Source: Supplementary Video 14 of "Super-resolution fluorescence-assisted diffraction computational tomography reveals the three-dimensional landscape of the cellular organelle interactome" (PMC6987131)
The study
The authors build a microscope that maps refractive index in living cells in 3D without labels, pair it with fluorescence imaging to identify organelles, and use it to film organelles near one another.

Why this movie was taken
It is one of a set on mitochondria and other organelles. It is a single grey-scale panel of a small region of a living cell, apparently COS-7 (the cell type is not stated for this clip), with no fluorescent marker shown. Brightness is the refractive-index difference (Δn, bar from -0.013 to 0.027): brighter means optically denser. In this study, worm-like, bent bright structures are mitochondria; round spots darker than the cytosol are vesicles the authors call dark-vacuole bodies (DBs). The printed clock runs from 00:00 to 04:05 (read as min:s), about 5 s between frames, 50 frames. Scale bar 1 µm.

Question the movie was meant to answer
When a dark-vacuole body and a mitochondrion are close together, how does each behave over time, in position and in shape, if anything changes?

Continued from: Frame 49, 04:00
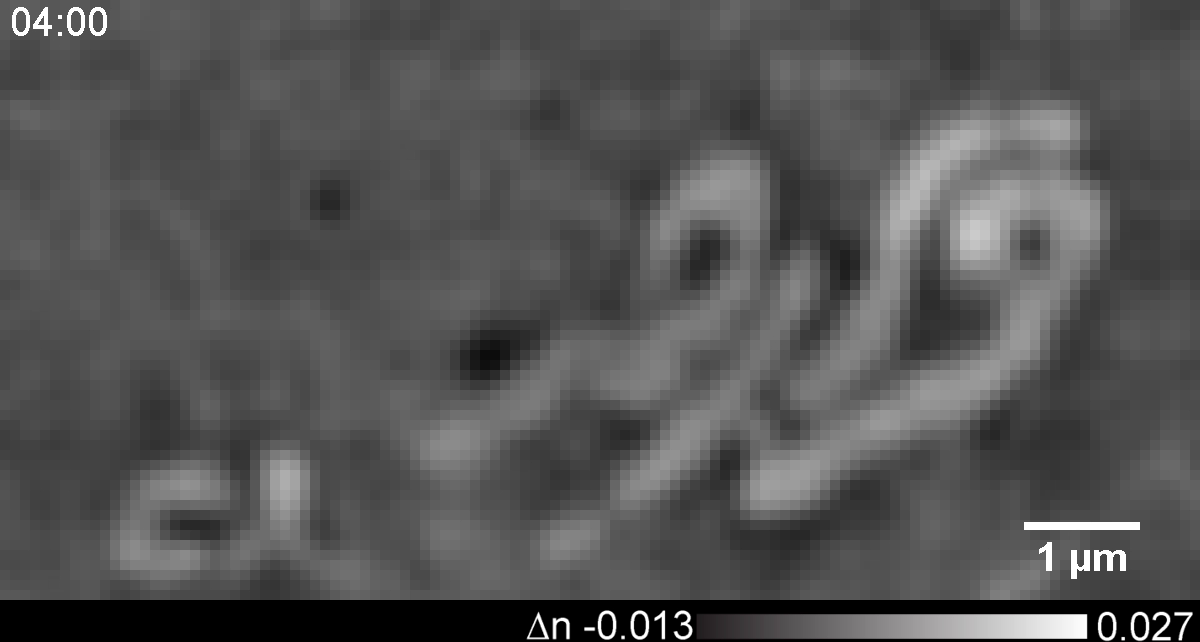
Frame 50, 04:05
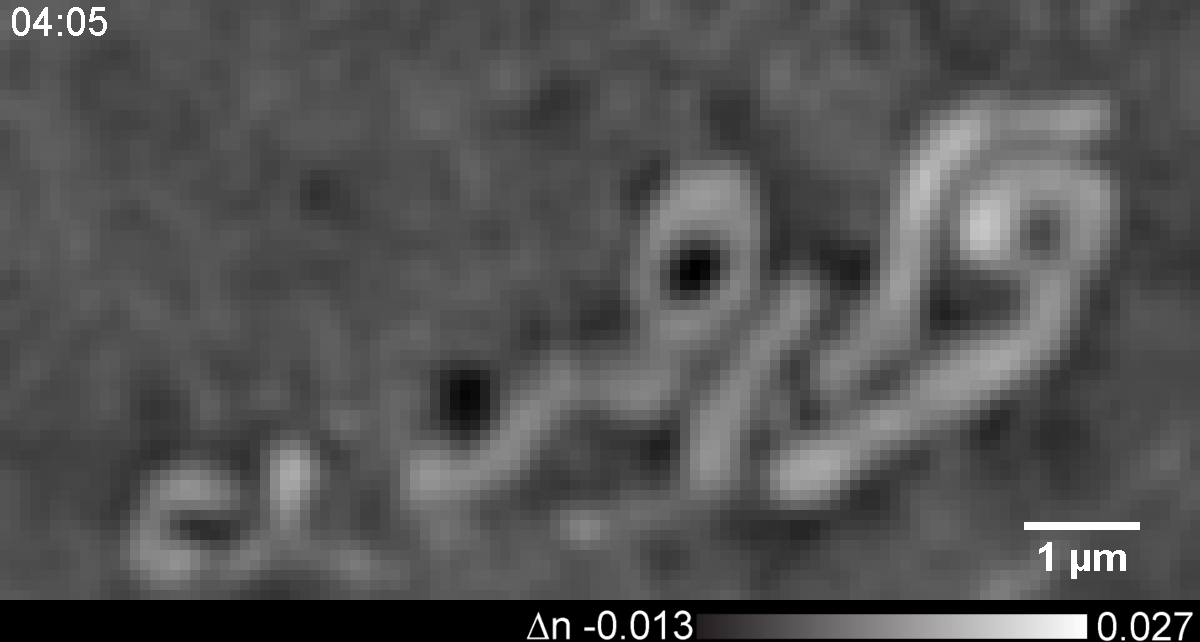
The large DB and its mitochondrial arm end the movie moving together again. The DB travels about 0.4 µm along the arm toward its tip, and the tip reverses its earlier withdrawal by about 0.3 µm in the same direction. The arm curves into a cradle around the DB, at about 0.5 µm centre to centre, and the DB rounds up. Renewed contact, pressing, or a shared cytoskeletal pull would all fit, and one step cannot show which moved first.

The enclosed DB darkens and rounds within its closed curl and is now as dark as the large DB, the best evidence that it is a vesicle and not just an opening; this supports a return to focus at 04:00. It and the curl shift together about 0.15 to 0.2 µm. The neighbouring loop shifts about 0.15 µm in a different direction, so the motion is local.

The straight mitochondrion's lower segment swings away from the dim end, leaving about 1 µm spanned by only a faint strand, which suits stretching or early fission. The same end looked as weakly joined at 03:15 and was continuous again by 03:30, so tilting remains a strong alternative and separation is unproven.

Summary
Mitochondria and dark-vacuole bodies (DBs) in this cell behave as flexible, mobile neighbours whose pairings last seconds to minutes. The large DB moves in bursts, pauses and reversals, probably motor-driven along microtubules. It enters the notch beside a mitochondrial arm by 00:10, and from 00:35 the two move together while the arm bends into a C, an L and then a V around it (00:35–00:55). The DB presses in, recoils and backs out (01:05–02:00), and the arm opens as it withdraws. The DB leaves by 02:30, visits the neighbouring curl (02:40–03:15), then returns to the arm at 03:30, 04:00 and 04:05, leaving in between. From 02:15 it is often elongated. A second DB stays within the curl whenever it can be identified. A spot in the neighbouring loop's coil is dark enough for a DB only early on and is denser than the cytosol for most of the movie, so its identity is uncertain. Apparent breaks in mitochondria mostly closed again, so depth changes compete with fission. No DB was clearly seen to fuse or divide.

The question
The movie answers this partly. Close DBs and mitochondria often move together, and mitochondria change shape more: the arm cradles the large DB at 00:50, flattens as it withdraws by 01:45, and curves around it again at 04:05. The large DB is nearly round for the first two minutes, then lengthens to 1.5–1.9 times its width along the arm (02:15–02:25) and the curl's flank (03:10–03:15). It rounds up when it leaves the arm (02:35) but is also elongated away from mitochondria (03:40–03:50). The enclosed DB shifts with its curl, as between 00:20 and 00:30. The large DB's pairing is reversible: at 02:50 it lies by the curl while the arm has straightened without it. However, the arm also bends while the DB stands still (02:05) and after it leaves (02:40). Frames 5 s apart cannot show which moves first, or separate a tether from pushing, crowding or a shared cytoskeletal pull.

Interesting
1. The mitochondrion that wraps a DB keeps it, whereas the arm, open on one side, loses its DB repeatedly (00:00, 02:50, 04:05). Wrapping may trap a DB mechanically or enlarge the contact. Mitochondria–lysosome contacts in cultured human neurons last about 90 s on average (PMC7985376), so reversible tethering is plausible if DBs are endolysosomal. Confidence is low, from one wrapped and one unwrapped DB. Testing: faster 3D ODT with organelle markers and a contact-site reporter, before and after tether depletion.

2. The mitochondrial arm reshapes without DB movement (02:05) and after the DB leaves (02:30–02:50). Its own motors, anchors or the endoplasmic reticulum may bend it, with the DB a passenger at times. I am fairly sure of the independence, not of the cause. Testing: image microtubules and ER alongside, then depolymerise microtubules. Depleting Miro1 would test mainly retrograde pulling, because TRAK adaptors still drive anterograde movement without Miro (PMC5793800).

3. The large DB deforms late in the movie (02:25, 03:15, 03:55), even while still. It may be flattened by a mitochondrion, stretched by motors or softer than before; a tilt or a merged halo could look alike. I am fairly sure of the change in outline, not of the cause. Testing: measure its 3D shape with a membrane marker, with and without microtubules.

4. The straight mitochondrion narrows at 04:00 and is joined to its dim end by only a faint strand at 04:05, with no DB evident there. This could be stretching or early fission. Confidence is low, since the same end looked as weakly joined at 03:15 and recovered by 03:30. Testing: label Drp1 and the mitochondrial matrix, and photobleach one side to test continuity.

